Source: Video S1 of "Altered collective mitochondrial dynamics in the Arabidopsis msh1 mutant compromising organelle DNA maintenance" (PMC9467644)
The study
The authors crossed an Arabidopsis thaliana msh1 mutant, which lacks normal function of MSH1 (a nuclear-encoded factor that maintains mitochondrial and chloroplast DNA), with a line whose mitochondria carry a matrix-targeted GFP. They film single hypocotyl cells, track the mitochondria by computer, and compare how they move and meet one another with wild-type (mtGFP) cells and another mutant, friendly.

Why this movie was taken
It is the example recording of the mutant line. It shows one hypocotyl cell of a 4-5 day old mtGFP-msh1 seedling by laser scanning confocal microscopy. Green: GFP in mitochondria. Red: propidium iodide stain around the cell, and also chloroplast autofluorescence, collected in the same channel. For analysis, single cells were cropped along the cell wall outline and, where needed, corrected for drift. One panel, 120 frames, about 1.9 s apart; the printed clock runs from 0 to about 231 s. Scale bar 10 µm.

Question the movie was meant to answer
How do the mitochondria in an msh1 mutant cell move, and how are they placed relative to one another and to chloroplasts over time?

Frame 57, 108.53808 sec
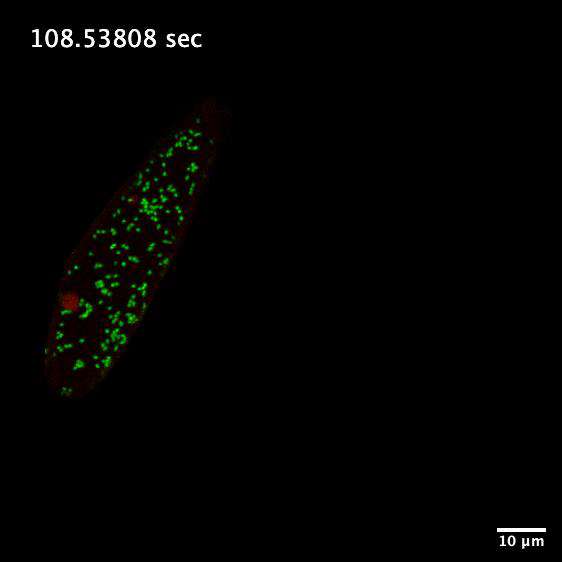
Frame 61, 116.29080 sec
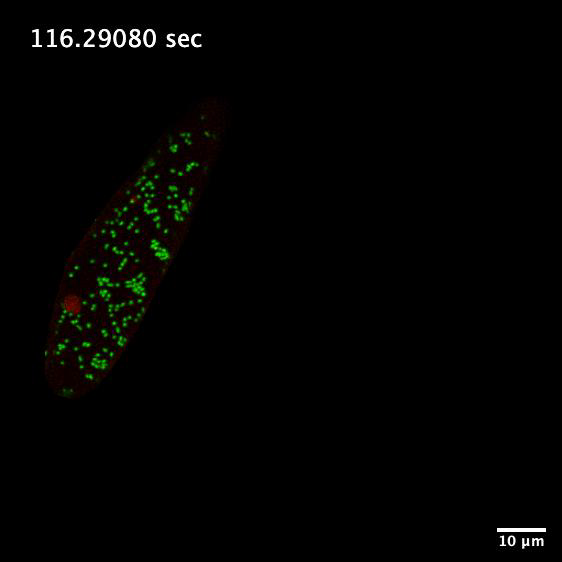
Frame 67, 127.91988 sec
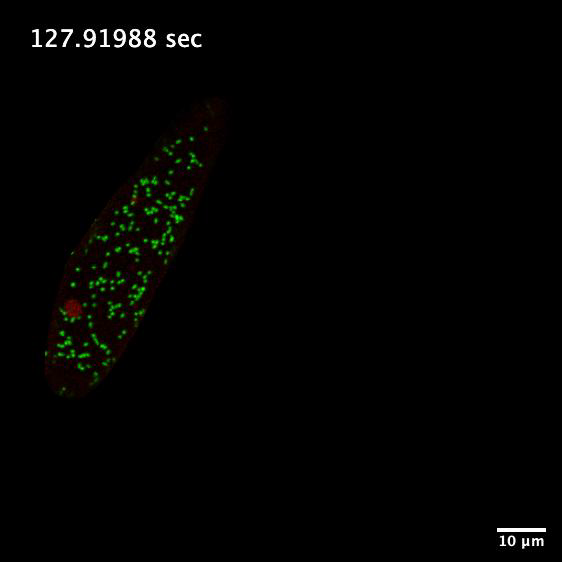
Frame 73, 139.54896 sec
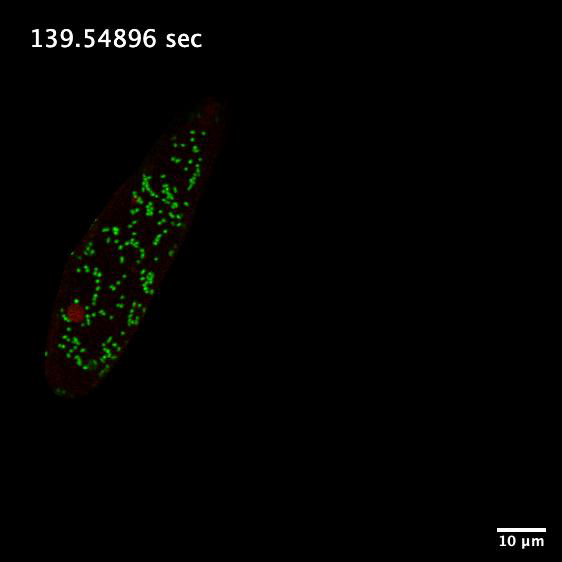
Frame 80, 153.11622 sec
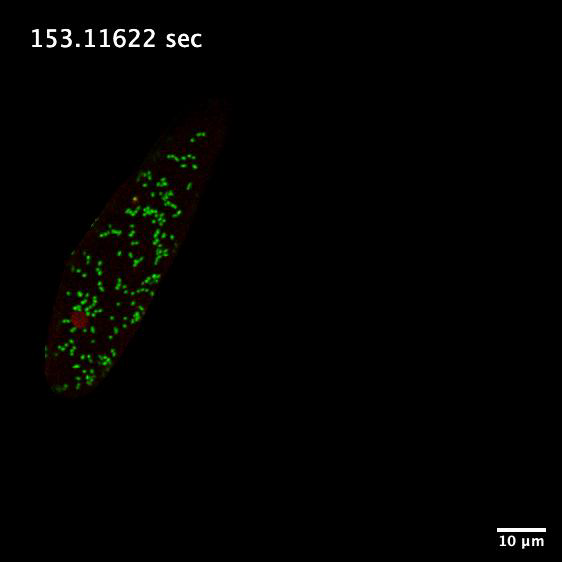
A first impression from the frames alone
A fixed small plastid keeps a mitochondrial partner for nearly 60 s and regains one after a gap. Seen: at least one mitochondrion stays within about 1 µm from about 109 to 167 s, with direct overlap at about 118 s and 147-157 s. The spot is alone at about 170-176 s, and a mitochondrion lies on or beside it again at about 184 s. The return was not covered in the summary and suggests a repeatedly used site. Known from other work: MSH1 has been reported in small epidermal and vascular plastids, so a small plastid in this mutant is a relevant place to look, but this movie shows neither MSH1 nor plastid type. Inference: a contact site, a docking point beside an anchored plastid, or overlap in depth.

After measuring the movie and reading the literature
Mitochondrion lingers by small plastid: ordinary parking
In one plant cell a mitochondrion stayed beside one tiny, nearly still red body (probably a small plastid) for about 50 seconds and a different one came by later, but many mitochondria in this cell park as long and return visits are the rule at ordinary spots, so nothing shows that the body holds or attracts them.

Contact, plastid identity and any MSH1 effect cannot be tested here: there is one focal plane, one red channel shared with propidium iodide, and no wild-type film. The tests that could be run went mostly against a special site.

The observation is right. A small red body, visible even with no mitochondrion on it, creeps only about 1 µm in 130 s. At least one mitochondrion is within 1 µm in 31 of 31 frames 57-87 (109-167 s), none in frames 88-94, and one again in frames 95-97. A coarse detector suggested a relay, but it merged neighbours. Finer detection shows one mitochondrion on the upper side for frames 60-87, about 52 s, and another on the lower side for frames 57-69. The first identity breaks near frames 77-80 under the loosest linking. The single return was by a different mitochondrion.

The reading as a repeatedly used site fails the first reader's own test. Among about 2,000 overlapping control points moving with the body, a run this long occurs at 2-6% in the same window, which was chosen because of the run, and at 7-11% over longer windows. Whole-film occupancy is 43% against 41%, with 12 visits against 12. A return within 10 frames follows a long run at 83% of 644 control sites. Parking is common: 67 tracks in this cell stay 28 frames or more and hold 19% of detections in these frames.

One measurement favours contact. Mitochondria within 1 µm move about 0.09 µm/s, less than half the ring speed, rare among equally occupied sites in the selected window and like chloroplast-associated mitochondria in mesophyll. But the partner is no slower than other parked mitochondria: 42% of 90 are as slow. Two brief visitors moved faster near the body than elsewhere, on three steps each. The contrast also shrinks over the full film. Centres coinciding to 0.23 µm suggest different depths at that moment (inference).

The paper says of this video that organelles may be static and occasionally co-localise with chloroplasts, and finds no significant genotype difference in enrichment. None of the five main figures shows this body or plastid dwell times. The nearest paper reports 10-14 s stays in unstressed hypocotyl cortex and a 270 s maximum around plastids with extensions. What is left as new is one 52 s stay in one mutant cell: real, probably ordinary parking, cause untested.

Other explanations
1) Plastid-associated pausing or contact, about 0.15. FOR: steps within 1 µm are 0.18 µm/frame (about 0.09 µm/s) versus 0.40-0.45 in the 1-3 µm ring; ratio as low at about 2% of occupancy-matched sites in frames 57-96 and 4% in 53-120; speed like the 0.05-0.10 µm/s of chloroplast-associated mesophyll mitochondria; the partner itself steps 0.15 inside versus 0.44 outside, but with only 2 outside steps. AGAINST: the partner is no slower than other parked mitochondria (42% as slow), nor clearly the lower one (22% of 476 as slow); the visitor at frame 95 moved faster near the body (0.25) than elsewhere (0.14), and another passer-by too (0.56 versus 0.34), on 3 inside steps each; over 120 frames the contrast shrinks to 0.23 versus 0.31, 12-17% of sites as low. 2) Depth overlap: compatible with parking or contact. Centres coincide to 0.23-0.28 µm in frames 81-82, suggesting different depths then; brightness is uninformative; needs a z-stack. 3) GFP bleed making a false overlap: rejected; partner red is 147-173 at frames 80-82 versus median 51, 95th percentile 84 for mitochondria of similar green. 4) A repeatedly used docking site: not supported by occupancy, visits or returns. 5) MSH1- or msh1-specific effect: untestable here.

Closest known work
Nearest: PMC8990311 (opened). In unstressed Arabidopsis hypocotyl cortex, epidermal chloroplasts move very slowly with stops up to several minutes; a mitochondrion occasionally stays 10-14 s around one; proximity is called not sustained; around plastids with extensions the longest mitochondrial dwell was 270 s; high light raises clustering. Same: hypocotyl cell, slow small plastid, temporary mitochondrial neighbours. Differs: msh1, 4-5 day seedling, about 52 s. Left as new: one longer stay in one mutant cell, still below 270 s. PMC7935954 (opened): in mesophyll about 42% of mitochondria stay with chloroplasts through 30 s, wiggling at 0.05-0.10 µm/s; similar speed, different cell type. PMC8136767 (passages): same group's wild-type hypocotyl tracking; no plastid dwell in the passages read. PMC7218140 (passages): proximity in vacuolated plant cells can be random collision. PMC13012880 (passages): mitochondria slower in mesophyll than epidermis. PMC8836938 (passages): MSH1 background; the specialised-plastid papers it cites were not opened.

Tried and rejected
Relay of several mitochondria: suggested by a coarse detector, which merged neighbours; rejected by finer detection. Slowing at the body: apparent against the ring, not against other parked mitochondria. Local crowding: density-matched controls hardly change the result. Repeated frames: none, frame differences 2.3-3.5. GFP bleed as sole cause of overlap: rejected. Enrichment at the body: 1.15 versus control 1.10. Out-of-focus partner: green brightness 143-145 versus 148-157, no depth evidence. Frames 1-52 are less certain, since the neighbouring chloroplast blurs the body's position.

